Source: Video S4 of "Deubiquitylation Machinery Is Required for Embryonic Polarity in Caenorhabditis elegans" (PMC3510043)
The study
The authors remove or deplete putative deubiquitylating enzymes (enzymes that take ubiquitin off other proteins), including MATH-33 and USP-47, and test what part they play in anterior-posterior polarity of the one-cell embryo. The centrosome, brought in by the sperm, provides the polarity cue.

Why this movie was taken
It is one of a set of live recordings used to follow the centrosome in control and mutant embryos. This embryo is from a math-33(tm3561) mutant (probable null) treated with usp-47 RNAi by feeding. It expresses TBB-2::GFP (beta-tubulin fused to GFP), which marks microtubules and makes the centrosomes visible. Single grey-scale panel; bright means more tubulin signal. The legend calls these movies time-lapses of confocal stacks. Embryos were generally kept at about 15-16 °C. The paper's figures place anterior at the left; this is not stated for the movie. Frame interval and scale are not given, and no clock or scale bar is visible in the two frames seen.

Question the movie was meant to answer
Where is the centrosome relative to the cell cortex and the paternal (male) pronucleus when it is first detected, and how does its position change over time?

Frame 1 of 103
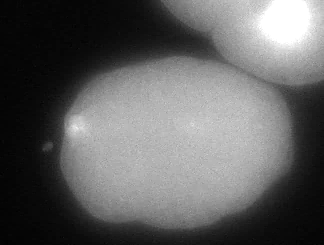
This is a one-cell C. elegans embryo around the end of female meiosis, before a clear polarity axis can be read from its tubulin. The oocyte supplies the cytoplasm and the maternal chromosomes. The sperm supplies the paternal pronucleus and a pair of centrioles, which recruit maternal material to become centrosomes that nucleate microtubules. In wild type, the centrosomes usually lie close to the cortex near the paternal pronucleus. There they trigger local loss of actomyosin contractility and PAR-2 loading, which defines the posterior. The experiment asks whether losing MATH-33 and USP-47 changes where the centrosome first appears, and so where its cue acts.

TBB-2::GFP is mostly diffuse, as expected when most tubulin is unpolymerised and the centrosomes are still weak nucleators. The strong focus against one end is most likely the meiotic spindle or its remnant, not the centrosome; the small body just outside that end is probably a polar body, which would make it the prospective anterior. A tiny, faint focus deep in mid-embryo, within slightly brighter cytoplasm, is a candidate sperm centrosome. If later frames show it growing, it began far from any cortex visible in this plane. Neither pronucleus can be resolved yet, so its relation to the paternal one remains open.

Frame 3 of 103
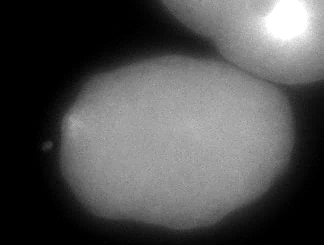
The meiotic spindle remnant is probably disassembling as the embryo leaves meiosis II. The TBB-2::GFP focus at the prospective anterior end loses intensity step by step and turns from a compact spot into a weak, diffuse patch, falling more than the surrounding cytoplasm. In wild type, the spindle's microtubules depolymerise at meiotic exit and the maternal chromatin forms a pronucleus; no pronucleus is visible here yet. The remnant could also be leaving the focal plane, although the presumed polar body beside it stays visible.

The mid-embryo focus stays in one place but does not grow. It weakens over these three frames and is only just detectable now, inside a patch of slightly brighter cytoplasm. This does not count against a sperm centrosome, because paternal centrioles are normally silenced during meiosis (PMC11288632) and would hold few microtubules at this stage. If it is the sperm centrosome, it lies about a third of an embryo length from the nearest visible cortex.

The surface remains uneven: the notch along one long side flattens while a shallow concavity becomes clearer further toward the opposite end. Cortical actomyosin is probably still contracting, but a lasting smooth, relaxed domain that would mark the posterior is not evident.

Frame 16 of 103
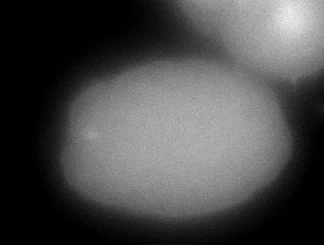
The embryo is leaving meiosis, and its meiotic spindle remnant is either dismantled or moving out of the plane. The TBB-2::GFP patch at the prospective anterior is almost gone by frames 5-7 while the polar body stays in view, which favours depolymerisation but does not rule out a remnant that has moved in depth.

Between frames 13 and 14 the focal plane changes abruptly (the polar body vanishes and outlines soften). In this plane a small, compact tubulin focus lies near the prospective anterior end, slightly inside the visible edge; by frame 16 it is a little deeper and blurrier. It is most likely the meiotic remnant persisting at another depth. In another embryo of this genotype, a similar focus stays near the anterior cortex in some planes and not others while the first centrosome appears at the opposite end. A sperm centrosome near the anterior is less likely, and only growth into an aster or splitting into two would show one. No pronucleus is resolved beside it.

The faint mid-embryo focus is lost by about frame 8, and its halo of brighter cytoplasm fades with it. Because a silenced paternal centriole would hold few microtubules, its loss leaves its identity open.

Ruffling continues, with shallow dents now around the prospective anterior. The smoother long side cannot be read as cortical relaxation, because the plane differs.

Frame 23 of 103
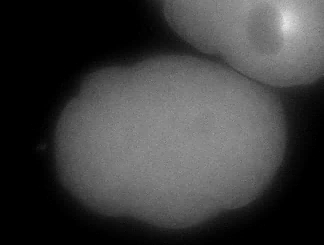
The embryo is moving from meiotic exit into pronuclear formation with its cortex strongly contractile. Once the polar body returns to the plane at frame 18, shallow dents form and relax. By frame 23 several constrictions lie on both long sides, including one toward the prospective posterior, so actomyosin probably still contracts over most of the surface. The posterior tip looks fairly smooth, but too briefly to call it a relaxed domain.

From frame 20 a small, rounded area that excludes TBB-2::GFP takes shape deep in the cytoplasm, somewhat posterior of centre. It stays shallow, only about 3% darker than its surroundings, through frame 23. This is probably a young pronucleus, because a re-forming nuclear envelope keeps tubulin out. Its distance from the polar body favours the paternal one. It forms almost exactly where the faint mid-embryo focus lay in frames 1-3. That focus was therefore probably the sperm centrosome or tubulin gathered around the sperm contents, which would place the sperm deep in the cytoplasm from the start of the recording. No centrosome is clearly resolved beside the pronucleus or at the nearby cortex now.

The neighbouring, apparently older embryo has a bright centrosome against a large pronucleus, so a mature centrosome would be obvious in this plane. The focus near the anterior persisted through frame 17, then was lost with the plane change, and is probably the meiotic remnant.

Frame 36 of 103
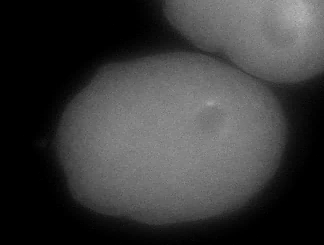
The sperm centrosome is beginning to mature and nucleate microtubules against a newly formed pronucleus. The tubulin-excluding pronucleus deepens and widens gradually and is a clear disc by frame 29, when the polar body also sharpens, so better focus adds to the step. A slight brightening on its rim at frames 26-28 becomes a faint TBB-2::GFP focus at frames 29-32 and brightens through frames 33-36. This attachment identifies the pronucleus as probably paternal and makes the earlier focus near the anterior more likely a meiotic remnant.

The centrosome is first clearly seen deep in the cytoplasm, about two pronuclear diameters, or over a fifth of the embryo's length, from the nearest visible cortex. It sits on the pronuclear side facing a long flank of the embryo, not the posterior tip. In the wild-type control movie, the first centrosome lies right at the posterior cortex. Cortex above or below this plane could be closer here, and a weaker, earlier cortical position could have been missed, although the mid-embryo focus at the start argues for a deep origin. By frame 36 the focus is slightly elongated, perhaps a separating centrosome pair, though two poles are not resolved.

The posterior half becomes smoother from about frame 29 while flattening and dents persist mainly anteriorly. Posterior contractility is probably falling, so a polarity cue may be acting despite this distance. Centrosomes far from the cortex can break symmetry in other work (PMC7848089), but PAR proteins are not visible here.

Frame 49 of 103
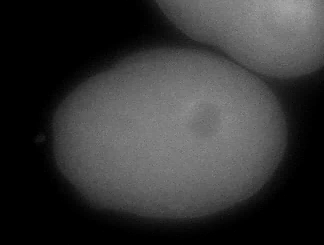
The centrosome stays attached to the paternal pronucleus and deep in the cytoplasm. The pronucleus and centrosome had drifted slightly toward the posterior by about frame 41, but the nearest visible cortex stays nearly two pronuclear diameters away, and after that the pronucleus edges back. The TBB-2::GFP focus is brightest at frames 38-42 and remains compact through frame 44, so it still nucleates few microtubules compared with the neighbour's centrosome.

At frame 45 the focus is visible without a clear pronucleus. At frames 46-49 the pronucleus is clear and the compact focus is replaced by a weak, drawn-out streak on the rim, nearer its anterior side. The centrosome therefore probably lies partly towards one face of the pronucleus, along the viewing axis, and may be moving around the nuclear envelope; disassembly is less likely. A second, very faint spot shows on the posterior part of the rim at frames 37 and 39. It could be the separating partner centrosome, but two poles are not yet securely resolved. Distance from the cortex above or below remains unknown.

The pronucleus looks slightly larger by frame 47, perhaps through nuclear import and chromatin decondensation, although a more central section would contribute.

The anterior cortex still contracts, with a distinct notch at frame 45 that is mostly gone by frame 49. The posterior has no comparable deep furrow, which is consistent with reduced contractility there but does not show that PAR polarity is established.

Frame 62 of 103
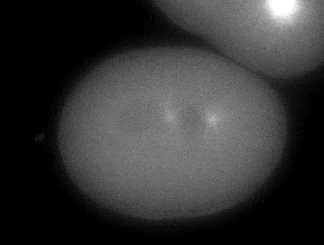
The two centrosomes have separated to opposite sides of the paternal pronucleus and are maturing. By frame 51 one TBB-2::GFP focus lies on its anterior side and a fainter one on its posterior side. Separation occurred outside the resolved view, probably by dynein pulling along the nuclear envelope. Both gain small asters by frames 58-62 as they presumably recruit more pericentriolar material. Their alternating brightness is probably focal.

The posterior centrosome stays beside the pronucleus, more than two pronuclear diameters from the posterior cortex, and does not approach it. The pronucleus drifts slightly towards the centre. A larger, faint tubulin-poor area just anterior to the leading centrosome at frames 60-62 is probably the maternal pronucleus approaching. In wild type the pair usually lies across the axis when pronuclei meet, then rotates; here it already lies along it.

The anterior cortex smooths after frame 53, so contractility is probably subsiding, with no deep pseudocleavage furrow seen in this plane.

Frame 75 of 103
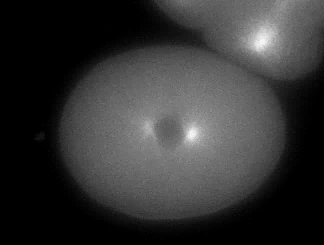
The pronuclei probably meet and the whole complex centres. The paternal pronucleus, with its two centrosomes, moves anteriorly and slightly across the cell, reaching almost the geometric centre by frame 75. The tubulin-poor maternal pronucleus closes on the anterior centrosome through frame 69 and is barely separate at frames 70-71. By then the paternal pronucleus is already close to mid-embryo, whereas in wild type the pronuclei meet in the posterior half (PMC5838244). The disc then grows steadily darker and slightly larger, so the two have probably come to lie one above the other along the viewing axis; fusion is not shown. In other work, dynein drives both the meeting and centration.

The centrosomes keep roughly the same spacing but the pair does not stay level. The anterior centrosome, faint and now between the two pronuclei, swings toward one flank, tilting the pair by about 20 degrees at frames 67-71; the tilt falls back to under 10 degrees by frames 74-75. The arriving maternal pronucleus probably pushes or pulls it aside. No rotation of about 90 degrees is needed. The TBB-2::GFP asters strengthen, especially the posterior one, consistent with maturation towards mitosis; the anterior one may simply be less in focus.

Centration takes the posterior centrosome further from the posterior cortex, extending the pattern of no close cortical approach. Anterior flattening is slight and transient.

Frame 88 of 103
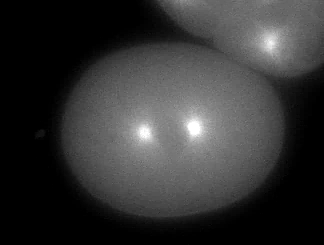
The embryo enters mitosis and its pronuclear envelopes break down at the cell centre. The tubulin-excluding disc stays distinct through frame 85, loses contrast at frames 86-87 and is only a faint tubulin-poor zone by frame 88. Both centrosomes remain strongly in view throughout, so TBB-2::GFP entering through a permeabilised envelope explains the loss better than a focal shift. No organised spindle microtubules or chromosomes are resolved between them yet.

The centrosomes keep maturing: the anterior aster strengthens steadily from the start of the interval and catches up with the posterior one, which was already strong, and both are full at frame 88. In other work, mitotic kinases drive the recruitment of pericentriolar material and γ-tubulin that raises nucleation. Better focus probably adds to the anterior gain.

The pair spreads slightly and rocks by a small angle but remains along the long axis. It sits near the centre, with neither centrosome nearing the cortex. The cortex is smooth, and posterior spindle displacement, a later readout of polarity, has not begun.

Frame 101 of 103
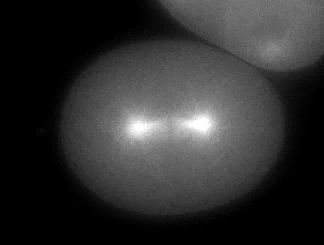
The embryo assembles a bipolar mitotic spindle between its centrosomes, reaching what is probably metaphase. The central tubulin-poor zone fills with TBB-2::GFP by frames 90-92, supporting envelope breakdown. The poles then move from slightly closer together to about a third further apart than at frame 88, mostly between frames 92 and 97, after which spacing nearly levels off. Sliding by motors such as BMK-1 and dynein pulling on astral microtubules could contribute.

Microtubule bundles extend inward from both poles by frames 99-101 and end at a narrow dim band midway, probably chromosomes aligned on a metaphase plate, although DNA is unlabelled. The band has not widened, so anaphase is not evident.

The spindle remains central and along the long axis, with similar distances from its poles to the two end cortices. The posterior shift expected from polarised cortical pulling has not appeared. It may simply come later, so this does not indicate lost polarity.

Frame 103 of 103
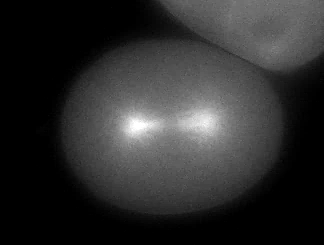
The spindle still looks metaphase-like as the recording ends, and anaphase is not shown. Its dim midzone, where unlabelled chromosomes presumably align, narrows at frames 101-102 as the microtubule bundles lengthen and sharpen. At frame 103 the gap is wider again and the poles are about 5% further apart. Loss of cohesion, kinetochore microtubule shortening and cortical pulling could produce this at anaphase onset. However, the gap is no wider than at frames 99-100, and the posterior aster turns broader and dimmer in the same frame, so rocking or focal drift could explain it equally well.

The spindle remains central, with no clear posterior shift. In another embryo of this genotype the spindle is also near the centre at metaphase and moves posteriorly only as it elongates, so this is too early to judge. Because the movie stops before cytokinesis, it cannot show whether division is asymmetric.

Across the recording, the first confidently identified centrosome was attached to the probable paternal pronucleus, deep in the cytoplasm, and neither daughter came close to a visible cortex. An out-of-plane cortical position remains possible, and PAR polarity cannot be judged from tubulin.

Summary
In the one-cell embryo, the sperm's centrioles build centrosomes that nucleate microtubules, provide a polarity cue and later form the spindle poles. The interval is unknown, so times are frame numbers. The presumed meiotic spindle remnant at the prospective anterior faded from one plane over frames 1-7 and probably reappeared in another at frames 14-17, while the contractile cortex ruffled until about frame 50. A tubulin-excluding pronucleus, probably paternal, appeared faintly from frame 20, where a weak mid-embryo tubulin focus had been in frames 1-3. It was clear by frame 29, with a centrosome at its edge that brightened by frame 36. The posterior cortex smoothed from about frame 29. Centrosomes flanked the pronucleus by frames 50-51. The maternal pronucleus probably arrived at frames 69-71, tilting the centrosome pair briefly, and the complex centred by frame 75; dynein probably drove this movement. TBB-2::GFP asters strengthened as the centrosomes matured. The envelope lost its tubulin exclusion at frames 86-88, and a spindle assembled and lengthened at frames 90-97. It looked metaphase-like from frame 99 and was still central at the end; anaphase was not shown.

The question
Largely answered for this plane. The first confidently identified centrosome (frames 29-36) was attached to the probable paternal pronucleus, deep in the cytoplasm, about two pronuclear diameters or a fifth of the embryo's length from the nearest visible cortex. It lay on the side facing a long flank, not the posterior tip. A fainter focus at the same site in frames 1-3, even further from visible cortex, was probably the sperm centrosome or tubulin around the sperm contents. The pronucleus and centrosome drifted slightly posteriorly until about frame 41, then moved back. The compact focus became a weak rim streak at frames 46-49. From frames 50-51, one centrosome lay on each side of the pronucleus, and neither came close to visible cortex before both centred (frames 62-88). In the wild-type control movie the first centrosome lies right at the posterior cortex, and in a second embryo of this genotype it also starts near the posterior cortex. Loss of MATH-33 and USP-47 therefore does not fix one position, and this one embryo cannot assign the deep position to it. Contact with cortex above or below the plane remains possible. The focus at frames 14-17 was probably the meiotic remnant.

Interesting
First, the posterior cortex smoothed from about frame 29 while the detected centrosome was deep, yet no deep pseudocleavage furrow formed. The clear lower flank never indented beyond about 2% of embryo length, against about 6% in the control movie and 10% in the sibling with a near-cortical centrosome. The cue may act at a distance, as reported elsewhere (PMC7848089), but more weakly. Confidence is high in the missing furrow in this plane, low to moderate in the cause. Imaging a centriole marker, NMY-2 and PAR-2 together in full stacks from fertilisation would test this.

Second, the centrosomes already lay along the long axis by frames 51-62, before the probable pronuclear meeting, which happened near mid-embryo. Only a transient tilt of about 20 degrees followed, instead of a large rotation. The deep starting position could preset spindle orientation, or this could be chance. Confidence is high in the alignment, low in the cause. Measuring three-dimensional centrosome angles in many control and mutant embryos would help.

Third, the spindle stayed central to the last frame. Posterior pulling may be weak or simply later; the sibling's spindle was also near the centre at metaphase and shifted afterwards. Confidence is high in the position, low that it is abnormal. Recording through cytokinesis, measuring daughter sizes and cutting spindles by laser to compare pole pulling would distinguish these.

